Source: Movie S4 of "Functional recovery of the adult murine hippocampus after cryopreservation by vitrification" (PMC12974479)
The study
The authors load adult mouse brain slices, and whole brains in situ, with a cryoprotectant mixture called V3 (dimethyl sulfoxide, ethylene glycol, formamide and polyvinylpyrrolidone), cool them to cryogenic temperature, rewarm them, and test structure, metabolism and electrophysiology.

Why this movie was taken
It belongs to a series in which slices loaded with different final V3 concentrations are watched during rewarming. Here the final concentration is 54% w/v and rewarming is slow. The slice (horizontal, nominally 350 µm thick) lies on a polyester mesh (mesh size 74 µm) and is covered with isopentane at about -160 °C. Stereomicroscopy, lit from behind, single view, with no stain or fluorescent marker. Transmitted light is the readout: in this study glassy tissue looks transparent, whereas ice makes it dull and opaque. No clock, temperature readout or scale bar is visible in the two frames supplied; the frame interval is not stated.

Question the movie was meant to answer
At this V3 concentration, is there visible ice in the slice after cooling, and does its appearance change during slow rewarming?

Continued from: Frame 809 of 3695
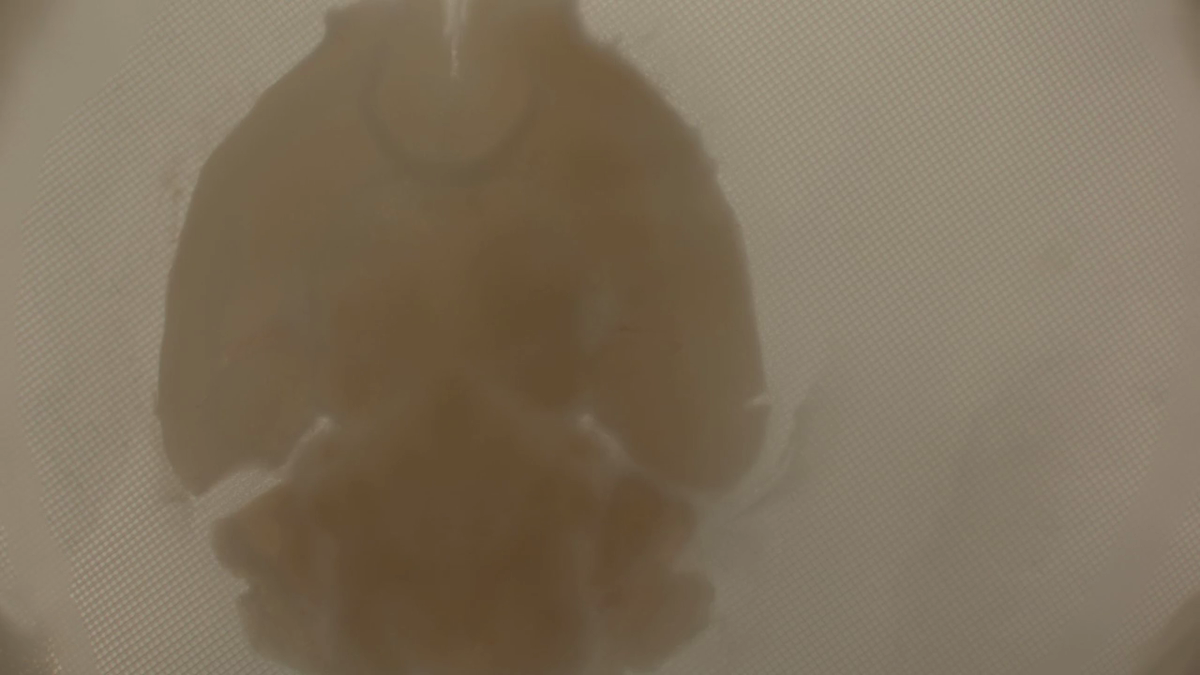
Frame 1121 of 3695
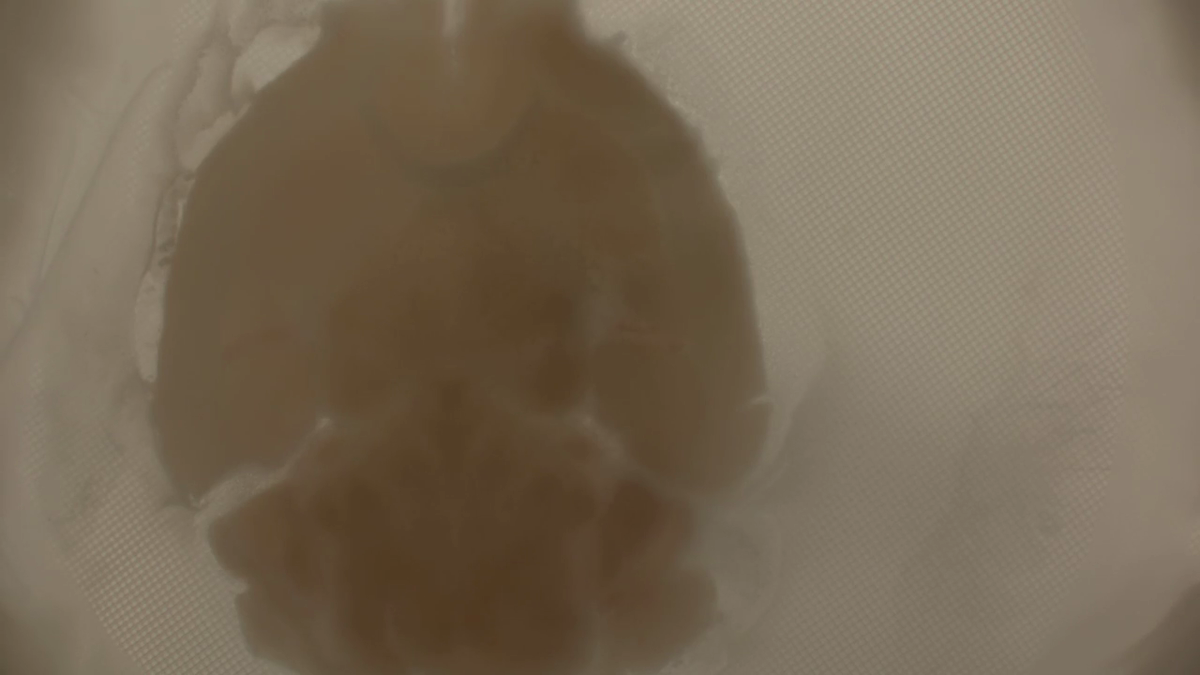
The slice is still losing transparency, which fits continuing devitrification: tiny ice crystals are probably growing and multiplying as warming makes water more mobile. The dimming remains graded, with no sharp front, but it keeps crossing the slice: the flecked hemisphere is past half of its loss early in the interval, while the smooth cortex gets there later. The cerebellum and brainstem stay darkest, and the cortex of both hemispheres has now dulled clearly while the mesh on the open side has not, so the loss belongs to the tissue. The frontal tract outline stands out less, as expected if scattering from new crystals is overtaking that from myelin. Faint paler streaks in the brainstem and cerebellum may be fibre tracts holding less freezable water than nearby grey matter, but this is a guess.

Outside the tissue, pale, sharply edged pockets open along the smooth cortex, and the mesh beyond them loses more than half its contrast while the open-side mesh stays sharp. A layer of residual V3 on that side is probably also turning cloudy with ice, and the pockets may be gaps in it; no flow is visible, though haze could contribute. The clefts and cortical nick persist, so the tissue shows no clear melting or fracture.

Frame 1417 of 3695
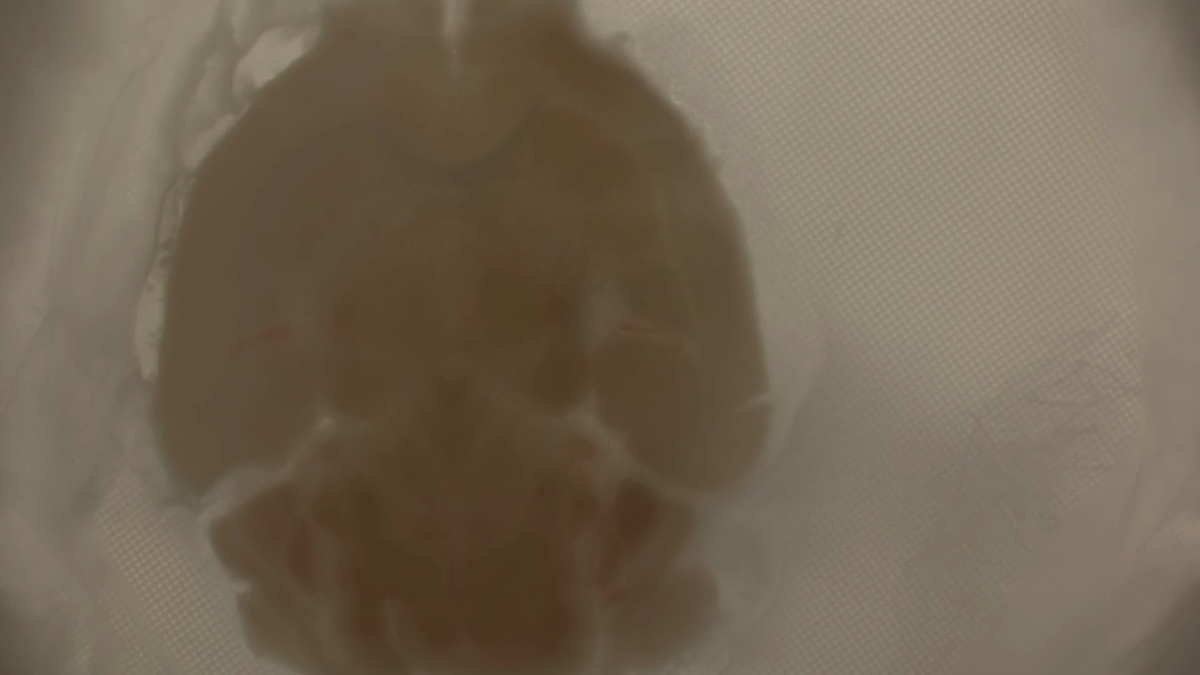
Ice in the slice is probably still growing, but mainly in the smooth hemisphere, which began to dull later. Its lateral cortex loses a further 9% or so of its light, while the flecked cortex loses about 4% and the central brain reaches its darkest near the end of the interval. The two cortices thus end almost equally dull, as expected if crystallization has crossed the slice and is nearing completion. The balance of wavelengths passing through the cortex hardly changes, so there is no optical sign yet that small crystals are coarsening.

Paired, blood-tinted bands just rostral to the caudal hippocampal region become easier to see, one side before the other. Their position, symmetry and tint suggest ventricular slits holding choroid plexus, with haemoglobin still in its vessels, rather than ice freezing differently in cell layers; a change of focus may also help. Pale tracts between brainstem and lateral cerebellum, probably peduncular white matter or narrow clefts, also stand out more.

The pale pockets beside the cortex keep their outlines while the mesh around them stays cloudy, which fits a frozen layer better than moving fluid. The clefts and nick persist, with no clearing that would signal melting.

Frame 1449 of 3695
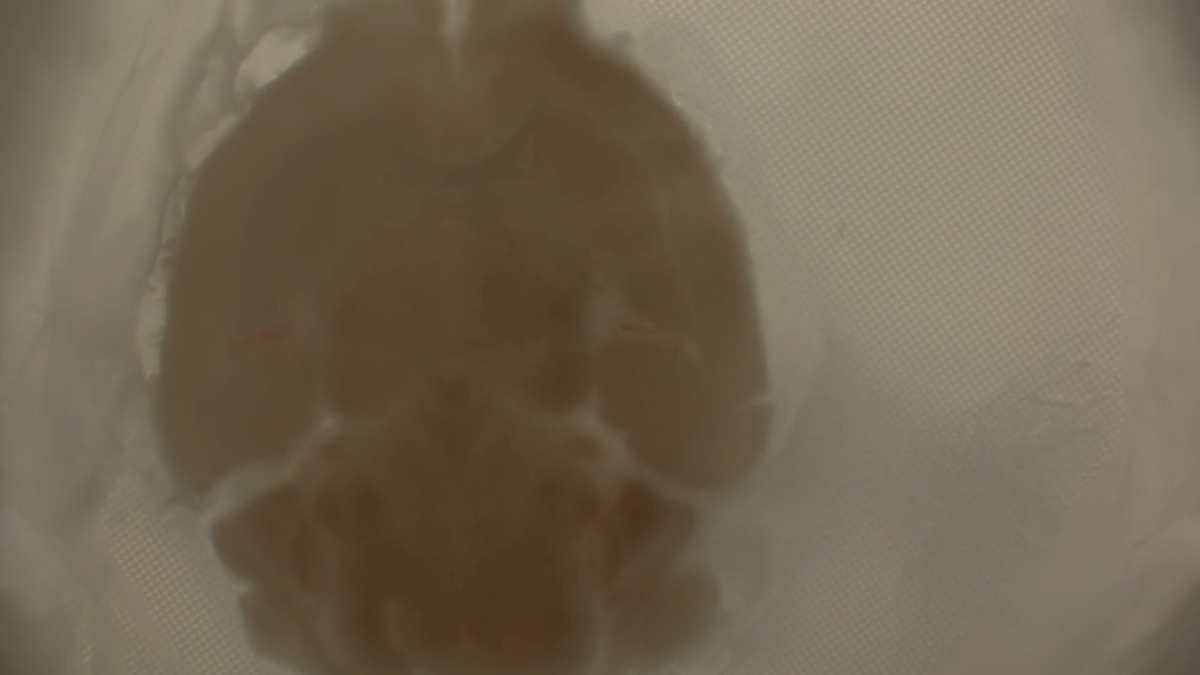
The slice shows no further ice growth or melting that can be separated from a change of view. It slides sideways as one piece and returns, while the pale pockets, clefts, cortical nick and cerebellar folia keep their spacing. The darkness of brainstem and cortex is essentially unchanged, so devitrification is either slow on this timescale or near a plateau; so short an interval cannot tell which.

The paired curved bands in the caudal cortex–hippocampal region fade and return together with the mesh beside the tissue, so this is focus, not ice dissolving and reforming. Their blood-like tint is shared with patches in the lateral cerebellum, as expected for haemoglobin left in the vessels of choroid plexus and meninges. Without a stain this remains an inference.

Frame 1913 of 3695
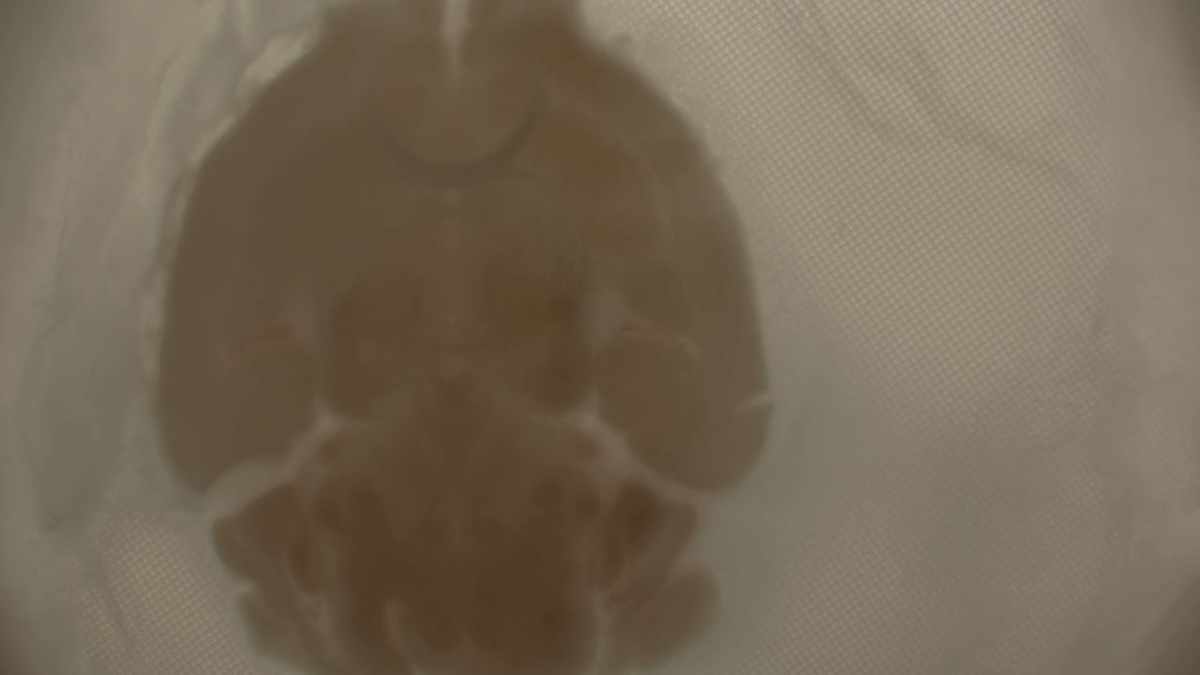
The slice has stopped darkening in its centre and flecked hemisphere, and both now pass more light. The flecked lateral cortex, central brain, brainstem and cerebellum each pale by about 7–10%, while the smooth lateral cortex, the last to dull, gains only about 3%. The background brightens by less than 2%, so lighting alone explains this poorly. The side that dulled first also pales first, which suggests that it runs ahead in the same sequence, perhaps because it is warmer.

Ice growth has probably passed its maximum. In warmed dimethyl sulfoxide glasses, transmitted light is lowest at peak devitrification and rises again as crystals recrystallize into fewer, larger ones that scatter less (PMC11008235); short wavelengths begin to recover here, as that would predict. The first melting could look similar, and without a temperature reading the two cannot be separated. The frontal tract becomes crisper, partly perhaps from better focus, as the mesh also sharpens. The tissue remains far duller than its early baseline.

Outside the tissue, wrinkles over the mesh fade, dark lines appear elsewhere, and late on the pale pockets beside the cortex lose their sharp edges. The residual V3 layer may be changing too, though moving isopentane or haze remains possible. The clefts and cortical nick persist, with no visible cracking.

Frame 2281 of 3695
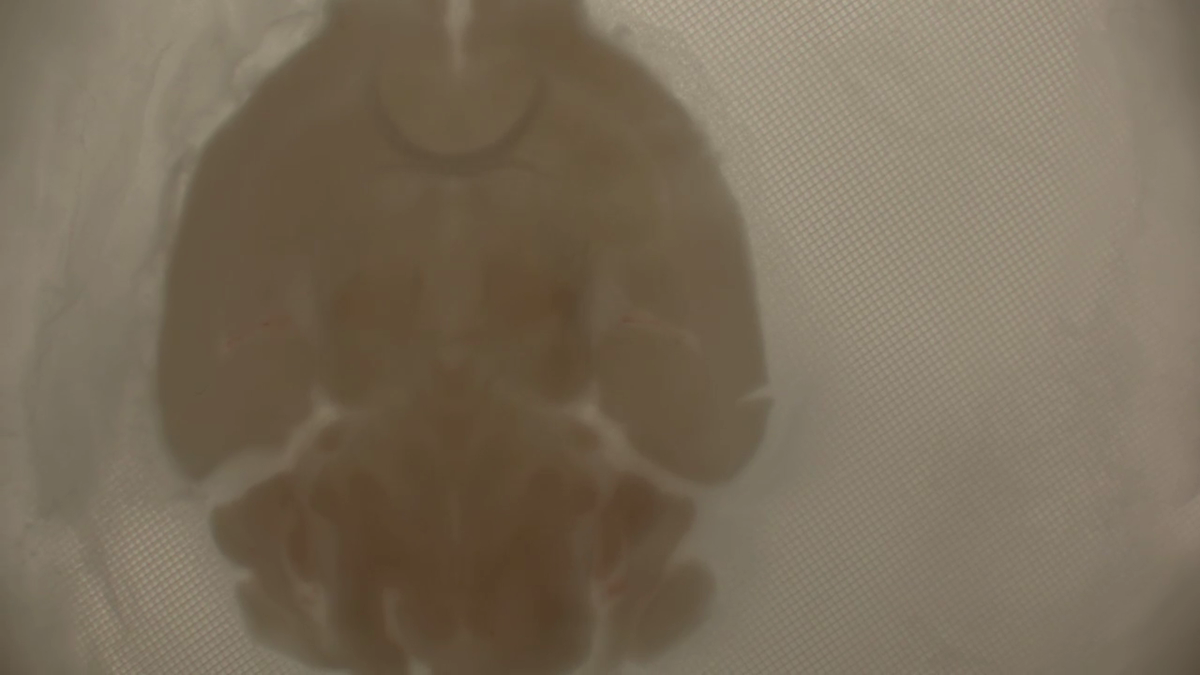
The slice is slowly regaining transparency. The central brain, brainstem, cerebellum and flecked cortex keep paling, and the smooth lateral cortex, which had hardly changed before, now pales at nearly the same rate, by about 5%. Ice is probably scattering less light, either because fine crystals are merging into fewer, larger ones or because some are melting back into the V3 solution. The gradual change, without a melting front, fits both: in a concentrated cryoprotectant, ice melts over a temperature range.

The frontal U-shaped tract now stands out along both arms, reversing its earlier loss of contrast, as expected if myelin scattering is re-emerging from weaker ice scattering. The mesh beside the tissue also becomes clearer and its wrinkles fade, so a thinning film or haze may contribute; yet a thinning veil should not by itself make the tissue paler.

The tinted bands near the hippocampus persist, favouring blood pigment over ice. The mesh remains hidden beneath the tissue, so clearing is incomplete. The clefts and cortical nick keep their shape, with no visible cracking.

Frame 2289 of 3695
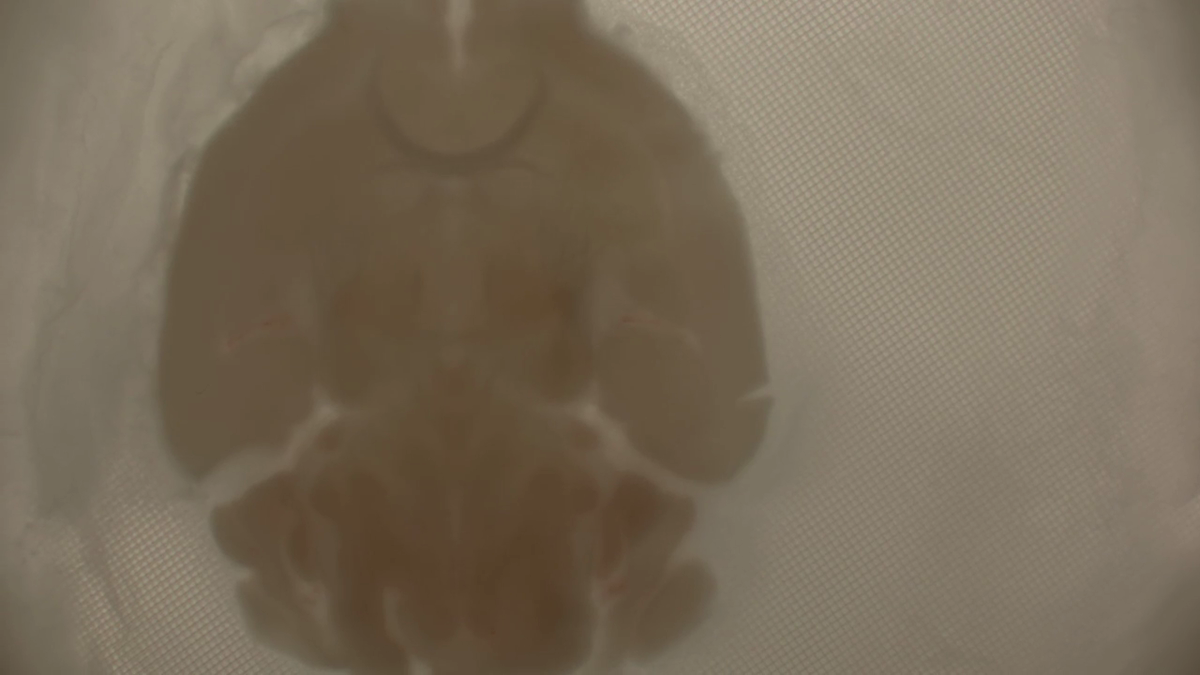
The slice shows no new ice growth or melting over this very short interval. The brainstem and cerebellum stay darkest, the lateral cortex keeps its tone, and the clefts and cortical nick are unchanged. Any melting or coarsening of ice is therefore too slow to register in these few frames, in line with the gradual paling seen earlier.

The blood-tinted bands near the hippocampus and small spots in the cerebellum become slightly crisper, while the frontal U-shaped tract looks thinner and a little softer. At about this time slice and mesh are nudged together by a small step, much less than the width of the commissural U, and then lie still, so the changes in crispness most likely come from a slight shift in focus with that nudge, not from ice altering around vessels or myelin. The tract's sharpness is thus weaker evidence for clearing than I implied; the slow paling of the tissue is the better sign.

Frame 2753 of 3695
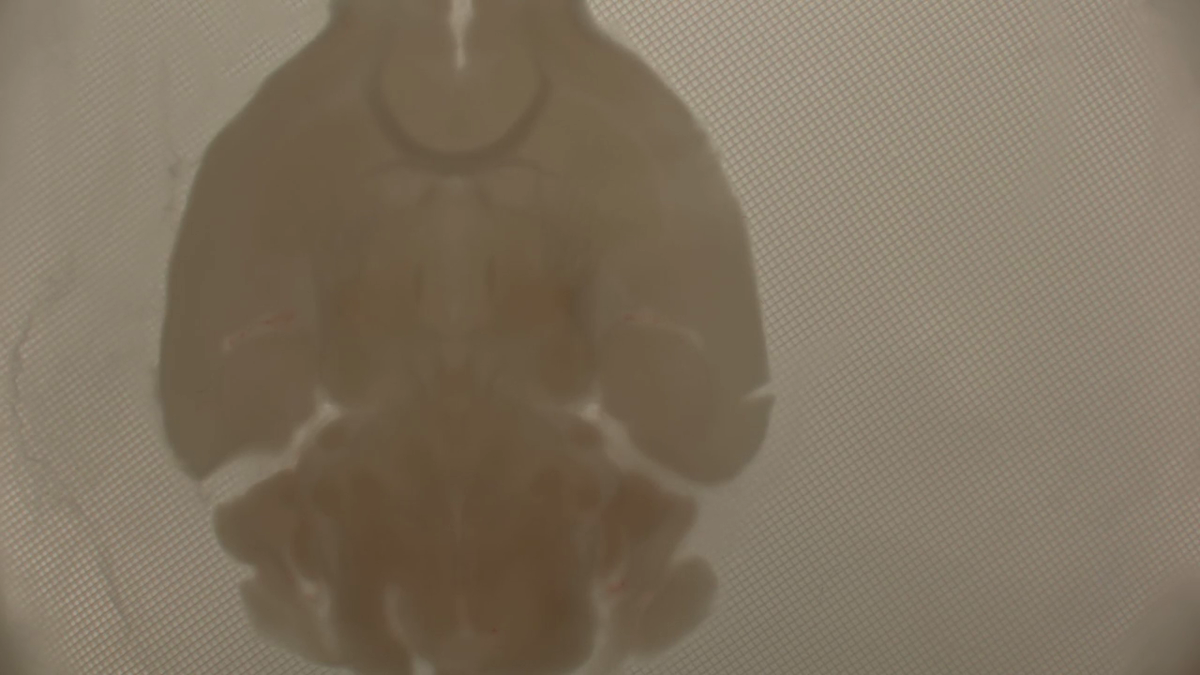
The slice keeps regaining transparency, probably as devitrified ice melts gradually back into the V3 solution. The brainstem, cerebellum and central brain pale by about 10–13% and both lateral cortices by about 7%, with no melting front. Paler central structures and the frontal U-shaped tract stand out better, although a clearer view also contributes.

Beside the cortex, a cloudy patch fades over most of the interval until the mesh shows through. A thin line near its outer edge stays in place, so the layer seems to clear where it lies. This fits ice melting in residual V3; dispersing frost or haze remains possible. If it is V3, its clearing alongside the tissue favours melting over crystal coarsening alone, though temperature is unknown.

The mesh stays hidden beneath the slice, so light scattering persists, from remaining ice, myelin or membranes. The clefts and cortical nick hold their shape, with no visible cracking; cellular damage cannot be judged at this scale.

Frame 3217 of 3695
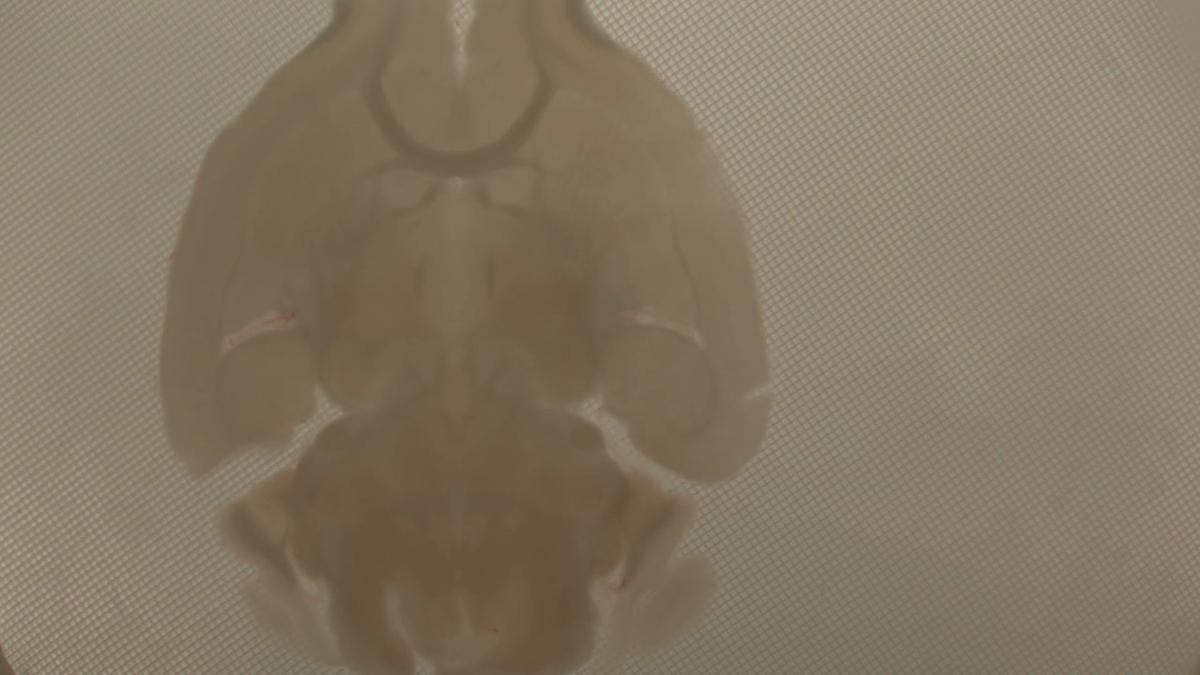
The slice is clearing faster, most plausibly because the ice that formed during rewarming is now melting back into the V3 solution. Paling is slow at first, then strengthens late in the interval, roughly doubling its rate in the cortex, while the background barely changes. Crystal coarsening alone explains such broad clearing poorly. The smooth cortex, last to dull, is still behind its counterpart. The lateral cerebellar lobes become almost as pale as the background, and the brainstem stays darkest, perhaps because of dense myelin, greater thickness or remaining ice.

As ice scattering falls, myelin dominates the contrast again. The frontal U sharpens, a thin line emerges beneath the lateral cortex, probably the external capsule, and the hippocampal outline returns. The mesh beside the slice was already sharp, so focus alone is unlikely.

The paired pale bands now read clearly as ventricular slits, probably with blood-tinted choroid plexus inside. The cortical nick fades mainly because the surrounding tissue pales, which need not mean healing. Optical recovery does not show that cells escaped ice damage.

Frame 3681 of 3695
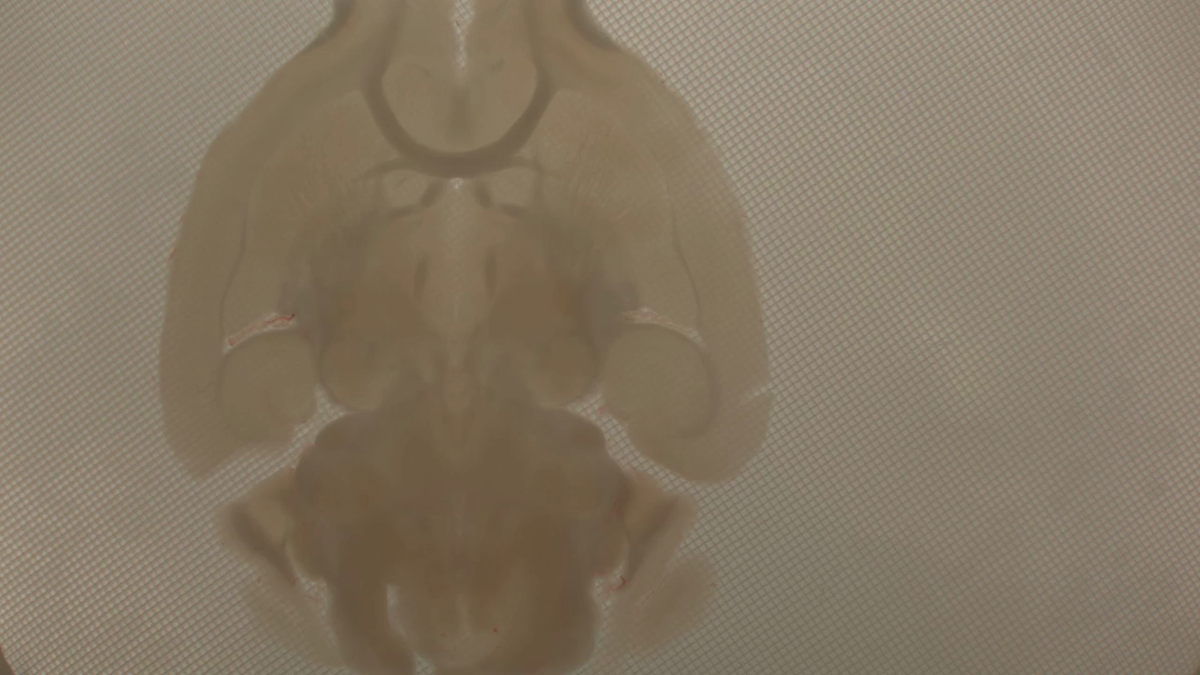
The slice finishes clearing, most simply because the last devitrified ice melts into liquid V3. Most paling comes in the first 120 frames or so and then levels off. The smooth lateral cortex, which lagged, now matches its counterpart once the lighting is allowed for, and mesh shows faintly through the cortex and the thin midline tissue, where scattering hid it before. The tissue is probably now clear as a warm liquid, not as a glass, though no temperature is shown.

Myelin again sets the contrast. Fine streaks, probably striatal fibre bundles, emerge on both sides, and the external capsule sharpens. Slender wings from the U, probably posterior limbs, with paired tracts behind that are probably the fornix, strengthen the identification of the anterior commissure. The brainstem stays darkest, as dense myelin would predict.

The smooth cortex returns to the transparency it had before dulling, so it was probably glassy after cooling. The once-flecked cortex ends more than 10% clearer than it began, so it probably held some ice from cooling. The sequence of partly clear, dull and clear again therefore suggests that 54% V3 limits ice on cooling without abolishing it and does not prevent devitrification during slow rewarming. The outline is intact and uncracked, but membrane or synaptic damage cannot be judged here.

